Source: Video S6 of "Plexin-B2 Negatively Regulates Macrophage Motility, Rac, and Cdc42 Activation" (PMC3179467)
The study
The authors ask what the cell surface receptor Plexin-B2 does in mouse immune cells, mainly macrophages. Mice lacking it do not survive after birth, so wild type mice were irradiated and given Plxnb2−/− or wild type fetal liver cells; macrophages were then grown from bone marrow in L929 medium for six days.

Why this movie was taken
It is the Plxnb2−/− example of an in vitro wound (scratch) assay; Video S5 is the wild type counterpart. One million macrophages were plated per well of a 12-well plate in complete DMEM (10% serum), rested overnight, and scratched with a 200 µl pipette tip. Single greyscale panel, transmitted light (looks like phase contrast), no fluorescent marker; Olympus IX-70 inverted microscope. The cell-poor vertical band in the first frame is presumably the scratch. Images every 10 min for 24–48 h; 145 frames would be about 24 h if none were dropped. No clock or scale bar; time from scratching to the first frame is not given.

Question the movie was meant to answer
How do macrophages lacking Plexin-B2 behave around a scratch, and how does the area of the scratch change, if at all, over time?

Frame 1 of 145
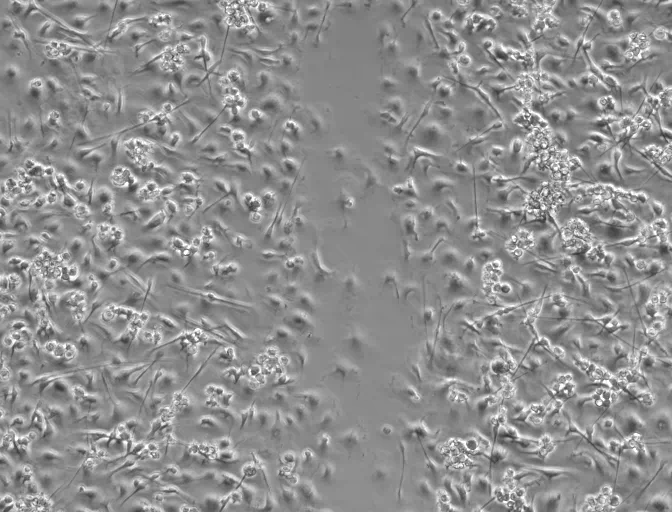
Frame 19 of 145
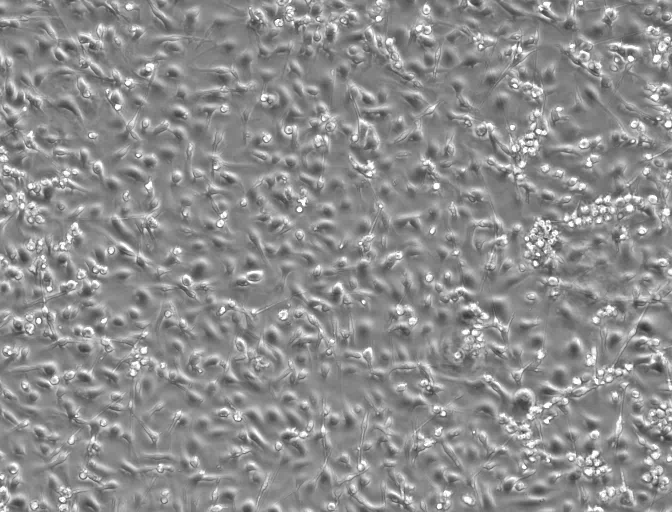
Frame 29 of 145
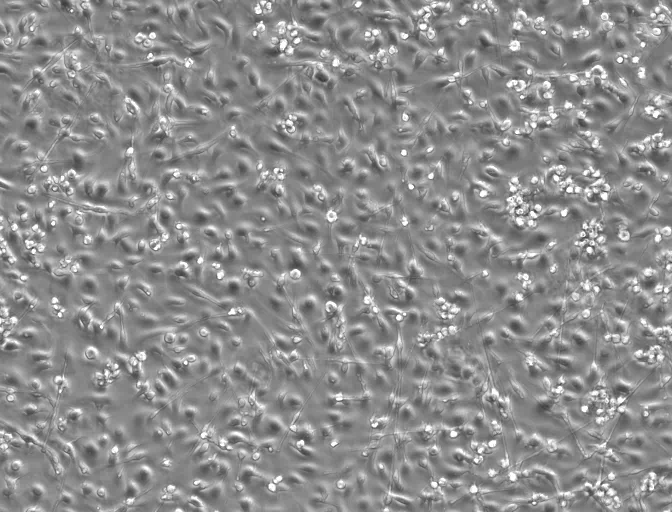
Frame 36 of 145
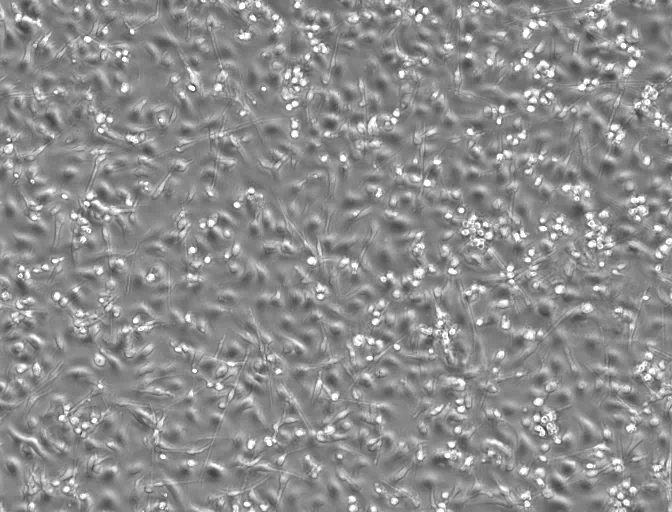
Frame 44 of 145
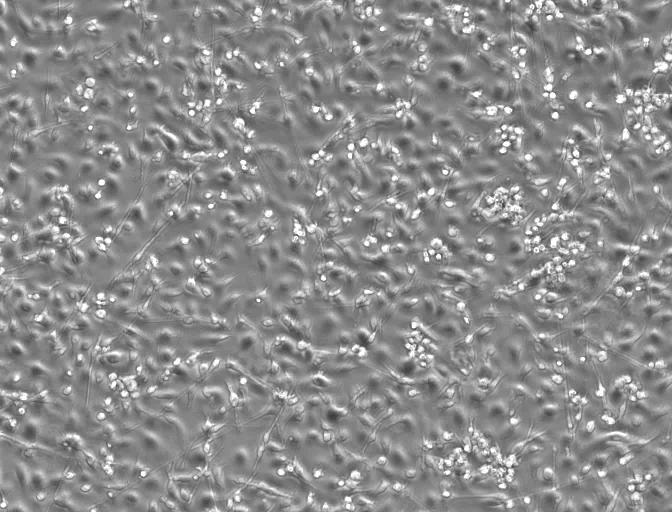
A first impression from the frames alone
Separate Plxnb2−/− macrophages fill the scratch within about nine frames, then even out density over about nine more. Seen: the continuous bare band in frame 1 is a small central pocket by frames 5 to 7 and has no continuous gap by frame 10. Cells enter singly, with no coherent front. By frame 19 spread cells are about nine tenths as dense in the band as in the flanks. Inference: migration dominates, because division is too slow. My notes found the companion wild type scratch still partly bare at the same frames, so Plexin-B2 may restrain entry into open substrate. Known: plexins can limit Ras-family GTPases and integrin adhesion in other cells. This is one scratch per genotype, with unequal widths and unknown delay.

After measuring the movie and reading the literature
Plexin-B2-lacking macrophages quickly refill a scratch, as published
In the one movie available, immune cells lacking Plexin-B2 move into a scratch and erase it within about nine frames, as the authors already reported; the single normal-cell movie closes far more slowly but started about twice as wide, so the pair cannot by itself show that the receptor is the cause.

The tests that would tie this to the receptor are missing: replicate scratches of matched width, a recorded delay after scratching, tracked cells and re-expression. None can be run on one field per genotype.

What is seen is clear. In the one knockout movie the bare band averages 63 px at frame 1, 20 px at frame 5 and under 1 px at frame 9. All eight row blocks of that field are below a tenth of their first width by frames 9 to 12, depending on threshold; in the one wild type movie none is before frame 12. There is no sheet-like front by eye. Texture in the band rises from 0.71 of flank level at frame 10 to 0.76 at frame 19 and about 0.8 later, while counts of spread cells reach flank level by frames 6-10. The reader's description holds; 'nine tenths' depends on the measure. Filling by migration is inferred from the short time.

Wild type starts at 120 px and still has 39 px bare at frame 20 and 7 px in the last frames. From similar width it clears more slowly: 56 to 39 px in eight frames, against 63 to 0.4. Several results count against a simple motility reading. Early clearing differs only 1.2-1.4 fold and the blocks overlap. Another edge measure has wild type narrowing more over frames 1-5. Knockout cells in the dense flanks show no faster change, although in the single pair of sparse movies they do, in line with Fig. 5A.

I considered whether a marked surface held wild type back. Bare pockets recur in place over medium times and run along the scratch. But the map of frames 21-50 does not predict the last frames (r 0.08), the side strip fills, and the knockout band has no gaps left to compare. A study that measured grooves after pipette scratching concluded that they did not impede closure (PMC6718675). Surface damage is therefore possible, untested and less likely than plain slow filling.

The source paper already reports the finding: faster closure in knockout cells, 5.44 v 3.43, p = 0.038, two experiments with six wells per group, with more active Rac and Cdc42 (Fig. 6A). Adhesion was similar, giving no support to the integrin idea. Fig. 8D's unit cannot be an edge speed for these movies; an area rate is likelier (inferred). Scratch width is known to alter closure (PMC10514857).

The result is real in this movie and published. What remains is a caution: the two illustrative movies differ in starting width and are single fields. Matched-width insert gaps and pipette scratches in both genotypes, with tracked cells, would separate motility from width and surface.

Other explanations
(1) Unequal starting width, 63 v 120 px. For: strongly changes time to closure (PMC10514857). Against: matched-width comparison still differs. Contributes to time to closure, about 90%; sufficient alone, about 10%. (2) Locally altered substrate or residue in the wild type field. For: bare pockets persist over medium times (detrended occupancy map frames 21-50 v 71-110, r 0.37, shifted null maximum 0.26; 71-110 v 115-145, r 0.56, null maximum 0.37), elongated along the scratch (autocorrelation at 25 px 0.56 along, -0.10 across), with a thin strip at x 440-465 at frames 21-50 (occupancy 0.71 v 0.84 and 0.90); static marks seen; image correlation is higher in the wild type band than in its flanks (0.204 v 0.099, 0.136). Against: the map of 21-50 does not predict the end (110-145, r 0.08, null maximum 0.16), so pockets are not fixed through the movie; the strip matches its left neighbour by 106-145 (0.883 v 0.883); the right flank also shows r 0.27 (null 0.24); the knockout band is already filled, so its lack of memory (r 0.03) is not a fair control; and the groove study found grooves no impediment to closure (PMC6718675). About 30%, untested. (3) Slow wild type filling with low density in the band, without any surface effect: fits the eventual filling and loss of map memory, about 45%. (4) Different delay after scratching: unrecorded, about 30% that it matters. (5) Division as main cause within 9 frames: about 5%. (6) Dropped or spliced frames: consecutive correlations 0.15-0.25 throughout the main movie, about 5%.

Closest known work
Nearest: PMC3179467 (source, opened): same finding, same movies, with replicates. Left as new: only the per-frame time course and the caution that this pair has unequal widths; no new biology. PMC10514857 (opened): width and single fields change closure in keratinocytes and fibroblasts; different cells. PMC6718675 (opened): pipette and magnet scratches leave parallel grooves, but the authors conclude these did not impede closure in equine chondrocytes and tenocytes; this counts against rival 2. PMC7846610 and PMC8211449 (search abstracts only, not opened): Plexin-B2 affects glioblastoma invasion and granule neuron motility.

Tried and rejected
Claim of wild type bare streaks fixed for most of a day: withdrawn, because the early map does not predict the last frames. Knockout band as control for map memory: withdrawn, no bare area left to compare. Groove study as support: reversed on fuller reading. Vertical alignment of wild type frames was unreliable before frame 51 (offsets -15 to 16), and raw and aligned maps agree. At threshold 12 wild type bare width does not shrink from frame 14 to 22 (82.4 to 83.9), showing threshold sensitivity. Diffusion fits: knockout D grew with the window, wild type D reached 0; not used. Column-threshold edges oppose the bare-area result. First S1/S3 correlation included overlay text; redone. S2 and S4 not opened (M-CSF, sparse cells).

